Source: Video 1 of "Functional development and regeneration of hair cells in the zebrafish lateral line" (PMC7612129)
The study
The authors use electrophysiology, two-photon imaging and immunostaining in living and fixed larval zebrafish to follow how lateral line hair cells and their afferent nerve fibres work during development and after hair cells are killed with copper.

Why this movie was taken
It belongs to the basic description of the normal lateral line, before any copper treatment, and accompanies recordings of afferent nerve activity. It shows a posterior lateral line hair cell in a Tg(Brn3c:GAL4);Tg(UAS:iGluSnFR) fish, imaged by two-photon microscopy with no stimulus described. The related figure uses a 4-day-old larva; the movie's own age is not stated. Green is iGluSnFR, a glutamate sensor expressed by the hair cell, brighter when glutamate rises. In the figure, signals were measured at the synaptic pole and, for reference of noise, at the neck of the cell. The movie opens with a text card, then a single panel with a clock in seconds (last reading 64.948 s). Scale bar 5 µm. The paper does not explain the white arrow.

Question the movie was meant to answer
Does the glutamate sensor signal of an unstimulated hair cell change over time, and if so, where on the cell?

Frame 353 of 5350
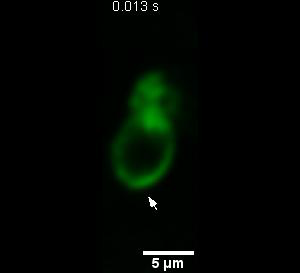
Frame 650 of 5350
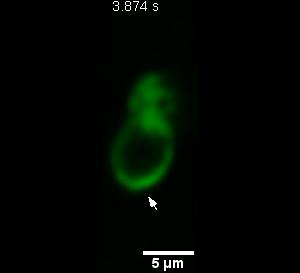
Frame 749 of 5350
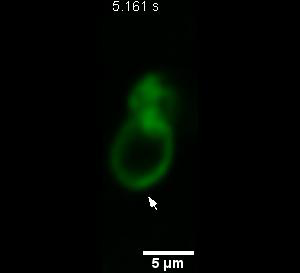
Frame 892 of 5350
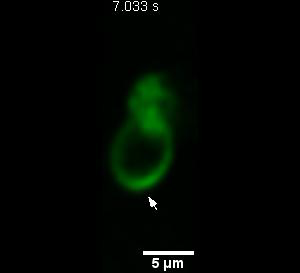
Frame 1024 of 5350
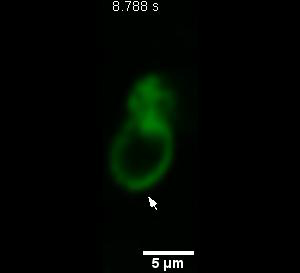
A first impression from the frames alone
Unstimulated base shows frequent, irregular glutamate transients lasting longer than single-vesicle signals. Seen: iGluSnFR at the base rises and falls throughout, with about 70 separate rises in 65 s, while the neck flickers by only 2-3%. Per the notes, the basal signal resembles itself for about half a second. Established: single-vesicle iGluSnFR signals decay in tens of milliseconds. Inference: something slower than sensor kinetics groups fusion events, such as small membrane-potential swings from resting transduction current, persistent CaV1.3 gating or ribbon-scale coordination. Spontaneous release itself is the movie's stated content; the half-second grouping is not explained by the background.

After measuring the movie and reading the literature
Resting hair cell flickers at signal-decay speed
In one unstimulated fish hair cell, glutamate flickers irregularly at the base, but each flicker lasts about as long as this glutamate signal normally takes to fade, so its length is not evidence that release events are grouped.

Three tests that would settle this could not be run: a decay measured in the same cell, block of release or transduction, and analysis of the original 396 fps data. What follows concerns one cell.

At rest the cell's base brightens and dims throughout 65 s while its neck barely changes. After correction for drift and bleaching the base varies by 12.8% and the neck by 1.8%; at prominence 0.10 there are 75 peaks in the base and none in the neck. Saturation and repeated frames are absent. The observation is confirmed, with a reservation: the shape of the rim varies a little with brightness (r = 0.44, -0.49), so a small focus contribution remains possible.

The proposed meaning is not supported. It assumed that a single release is seen for only tens of milliseconds, so longer signals need grouped fusions. In this very preparation the same laboratory fits the response to one 50 ms step with a decay of 0.29 s, and another group reports recovery in 250-400 ms after a step, which it attributes to clearance or the end of release.

I simulated independent random release sampled as in the movie. With decays of 0.29 and 0.33 s and ten events per second, it cannot be told from the trace on 12 statistics (p = 0.11, 0.245). All 22 grouped models with a fast decay were rejected (p at most 0.017), mainly because their signal falls too sharply. The real signal keeps 0.55 after 0.117 s in its steepest falls, as a 0.29 s decay predicts; 0.05 s would leave 0.12-0.13. 

Against me: only 2 of 12 independent settings fit clearly; at 0.29 s, 5 and 20 events per second fit poorly (p = 0.05, 0.02), and 0.20-0.25 s fails. The autocorrelation is slightly above the 0.29 s prediction, and the reference decay is evoked and may contain continuing release. Slow signal decay is therefore sufficient, its cause is untested, and weak grouping remains possible.

The paper already shows the observation. Peaks read by eye from Fig. 1D align with the movie from 10.3 s (score 2.72, control maximum 1.50), and its legend calls them spontaneous release and cites this movie. Fig. 3D shows activity in 10 of 10 plotted control traces; in Fig. 3E two traces are marked silent. Figs 5 and 9 and Video 2 use calcium indicators. The Discussion names resting transduction current and CaV1.3. Clustered afferent spikes are also known. What is new is only the check itself.

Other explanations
1. Grouping of release by resting transduction current, membrane potential or CaV1.3 gating as an important cause of the 0.3-0.5 s persistence: about 20%. For: single-vesicle signals are given as 15-50 ms from other preparations, which independent release cannot stretch to fit (tau 0.05 s gives lag-1 autocorrelation 0.09 against 0.67); afferent intervals show positive serial correlation in 15 of 26 recordings; the small excess over the 0.29 s prediction leaves room for it. One Fig. 3D trace shows bumps lasting seconds, so slow modulation occurs in some cells. Against: 22 of 22 fast-decay grouped models tested were rejected, as were 2 of 2 with slow decay plus strong rate modulation. Weaker modulation was not tested. 
2. Coordinated multivesicular events: cannot tell; no quantal calibration. Millisecond coordination would not lengthen a half-second decay. 
3. Movement, focus, compression or averaging: about 5% as the main cause. The neck stays at 1.8%, and the authors' trace of the 396 fps data shows the same peaks. The rim-shape correlations are against dismissing focus entirely. 
4. Undetected water movement at the cupula: not tested.

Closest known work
Nearest: PMC7612129 (source, opened): the transients, very probably from this very recording, plotted and called spontaneous release. 
PMC7612133 (opened): same laboratory, transgenes and rate; response to a 50 ms step decays with tau 0.29 s. Same time scale; evoked, not spontaneous. 
PMC6325263 (opened): lateral line iGluSnFR; single vesicle 15-50 ms, but recovery after a step 250-400 ms, attributed to cessation of release or clearance. 
PMC7255799 (opened): iGluSnFR can slow glutamate uptake; simulated decay exceeds 100 ms at the highest expression. Not hair cells. 
PMC6173758 (opened): unstimulated afferent spikes are serially correlated and switch modes. Postsynaptic, several hair cells. 
Trapani and Nicolson 2011: not readable here. 
Left as new: only the comparison of this one trace's persistence with the published 0.29 s decay, a check rather than a finding.

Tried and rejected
First registration by phase correlation jumped by 4 px in the opening 3 s, probably from the fixed arrow or compression; replaced by windowed cross-correlation on the cell with the arrow excluded. A check failed on a library argument. Independent models with tau 0.04-0.25 s were rejected; tau 0.4 s overshoots lags 2-3. The free-offset fit (0.42 s; resampling 0.30-0.51) has a negative offset, partly from detrending, and is less trusted. Two models of slow decay plus strong rate modulation were rejected. Video 2 was opened and is not comparable.

